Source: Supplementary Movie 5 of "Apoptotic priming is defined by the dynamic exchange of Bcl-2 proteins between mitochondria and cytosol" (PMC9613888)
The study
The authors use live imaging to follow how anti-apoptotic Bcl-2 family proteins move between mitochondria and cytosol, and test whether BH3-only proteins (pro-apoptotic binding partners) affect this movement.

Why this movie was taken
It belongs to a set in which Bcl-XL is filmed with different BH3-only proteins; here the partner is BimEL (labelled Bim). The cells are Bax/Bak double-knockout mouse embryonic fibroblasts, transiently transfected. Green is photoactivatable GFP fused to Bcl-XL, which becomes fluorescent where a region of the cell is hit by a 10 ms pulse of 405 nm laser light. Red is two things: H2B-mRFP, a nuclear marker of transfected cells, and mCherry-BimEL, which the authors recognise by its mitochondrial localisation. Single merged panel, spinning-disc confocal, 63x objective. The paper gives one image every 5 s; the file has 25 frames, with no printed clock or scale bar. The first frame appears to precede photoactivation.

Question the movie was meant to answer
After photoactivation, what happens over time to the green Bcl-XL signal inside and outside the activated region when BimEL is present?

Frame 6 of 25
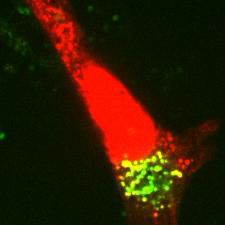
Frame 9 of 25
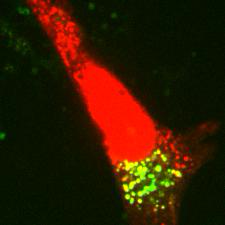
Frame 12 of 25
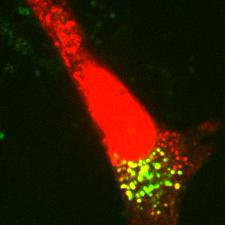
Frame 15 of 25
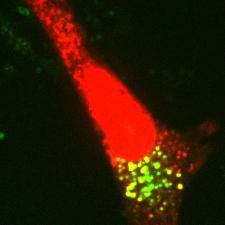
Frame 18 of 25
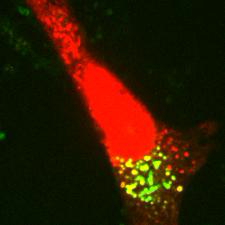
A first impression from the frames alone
Activated Bcl-XL stays on its mitochondria and does not spread to BimEL-rich mitochondria close by. Seen: the edge between marked and unmarked mitochondria stays sharp for about 95 s (at 5 s per frame). The notes measured about 73% of the signal still in the patch at the end, and the share outside rising only from about 8% to 18%. Known: Bcl-XL normally exchanges between mitochondria and cytosol quickly, and the notes report clear spreading in the companion cell with Bcl-XL alone. Inference: BimEL holds Bcl-XL on the membrane and stops its return to the cytosol, so a pro-apoptotic partner changes where its inhibitor lives. This directly answers the movie's question, but it rests on one cell.

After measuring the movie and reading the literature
Bim holds Bcl-XL on its own mitochondria
In the one cell filmed with the death-promoting protein Bim, a light-marked patch of the survival protein Bcl-XL mostly stayed on the mitochondria where it was marked for about 95 seconds instead of spreading through the cell, as the source paper already reports and plots for 40 cells per condition.

First, what could not be tested: whether Bim binding is the cause cannot be decided from these movies, and only one cell was filmed with Bim. Bleaching cannot be corrected independently, because the green debris is unstable.

Bcl-XL protects cells by binding death-promoting partners on mitochondria; unbound, it cycles quickly between mitochondria and cytosol. Here a patch of photoactivatable Bcl-XL below the nucleus is switched on between frames 5 and 6.

The observation holds in this one cell. At frames 23-25 the patch keeps 70-74% of its signal over three mask thresholds, and 75% when the bright mitochondria are followed as they move. The share outside goes from 14% to 28%. Distant BimEL-bearing mitochondria gain about two grey levels beside a patch above 100, and the long extension gains nothing measurable. The border is not absolute: the area beside the patch rises from about 4 to 8.5 grey levels, then levels off.

The same measure sees spread where it should. Bcl-XL alone keeps 44% and Noxa, a weak binder, 50%; tBid, Puma and Bad keep 83%, 90% and 70%. So retention appears in 3 of 5 companion movies and is absent in the expected 2, one cell each.

Two results go against a strong reading. In pixels that never saturate, Bim keeps 64% and tBid 61%, against 49% alone and 56% with Noxa: the order survives but the gap shrinks. And the Bim cell's mitochondria are more often round than in the spreading cells, so fragmentation may contribute. Bcl-2 without a partner does not settle this, since it too falls to about 55% by 125 s.

That binding is responsible rests on the paper's FRAP. BH3-dead tBid has no slowing effect, BimEL2A an intermediate one that fades, and the groove mutant R139D recovers faster, to the same final level. I put binding at about 90% as main cause.

None of this is new. The abstract states it, and Fig. 2A shows what appears to be this cell, with mean curves from 40 cells per condition that agree with my Bim and Bcl-XL-alone values. Fig. 3A repeats it by FRAP in another cell type. Earlier work had shown Bcl-XL in equilibrium with the cytosol and mutual stabilisation with Bax, and two-site binding of BimEL to Bcl-XL. Only the gain on distant mitochondria is unplotted, and it mirrors the plotted loss. The finding is real, explained and already published.

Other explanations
1. Fragmented mitochondria prevent spread along a continuous membrane. For: 43% of green objects are round in the Bim cell, against 17% alone and 9% Noxa; Puma's round share is also high (0.40) although it looks partly networked by eye, so the movies do not separate shape from binding. Bcl-2 without a partner is a weak rebuttal: it leaves more slowly than Bcl-XL but falls to about 55% by 125 s (Fig. 1B). Against: BH3-dead mutants and R139D by FRAP. About 7% as main cause; may contribute.

2. Saturation and display. For: it narrows the gap (Bim 0.64 against Noxa 0.56 in never-saturated pixels). Against: the alone and Noxa movies saturate more at frame 6 (21%, 15%) and still spread, and far-mitochondria gain does not depend on saturated pixels. It alters the size of the effect, not its presence. About 2%.

3. Bleaching or focus. Lowers inside and outside together and cannot make a sharp border; the within-movie share measure agrees. About 1%.

4. Different Bcl-XL or Bim expression, or few open sites on far mitochondria. Not testable in one cell; not excluded as a contributor.

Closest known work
PMC9613888 (source, opened): same movie, proteins, cells and conclusion. Left over: only a measurement of gain on distant mitochondria, which mirrors the plotted loss.

PMC3594749 (opened by keyword passages): nearest earlier paper; same kind of live-cell exchange measurement. Bcl-XL is in equilibrium between cytosol and mitochondria, and Bax and Bcl-XL stabilise each other's membrane forms. Differs: partner is Bax, not Bim.

PMC6414199 (opened by keyword passages): BimEL binds Bcl-XL in live cells by two sites and BimEL-2A still binds. Differs: measures binding, not movement.

PMC5864878 (opened by keyword passages): models Bcl-XL moving Bax off membranes; contrasting view, about Bax.

PMC10185343 (not opened, abstract opening only): PUMA C-terminal sequence binds anti-apoptotic proteins and membranes.

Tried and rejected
Movement of marked mitochondria out of a fixed mask: following bright objects gives 0.75, so it is not the explanation. 
Mask threshold: 0.70-0.74, no effect. 
Saturation: lowers Bim retention to 0.64 and tBid to 0.61 in never-saturated pixels; order against alone and Noxa kept. 
Green debris as a bleaching reference: fades or moves in every movie (Bim 34.4 to 20.6), unusable. 
Far-mitochondria measure for Bcl-XL alone: invalid, that cell has no red mitochondria. 
Ring values in tBid and Bad turn negative through fading debris; not used. 
Object shape as a test of fragmentation: weak because patches clump, especially tBid.

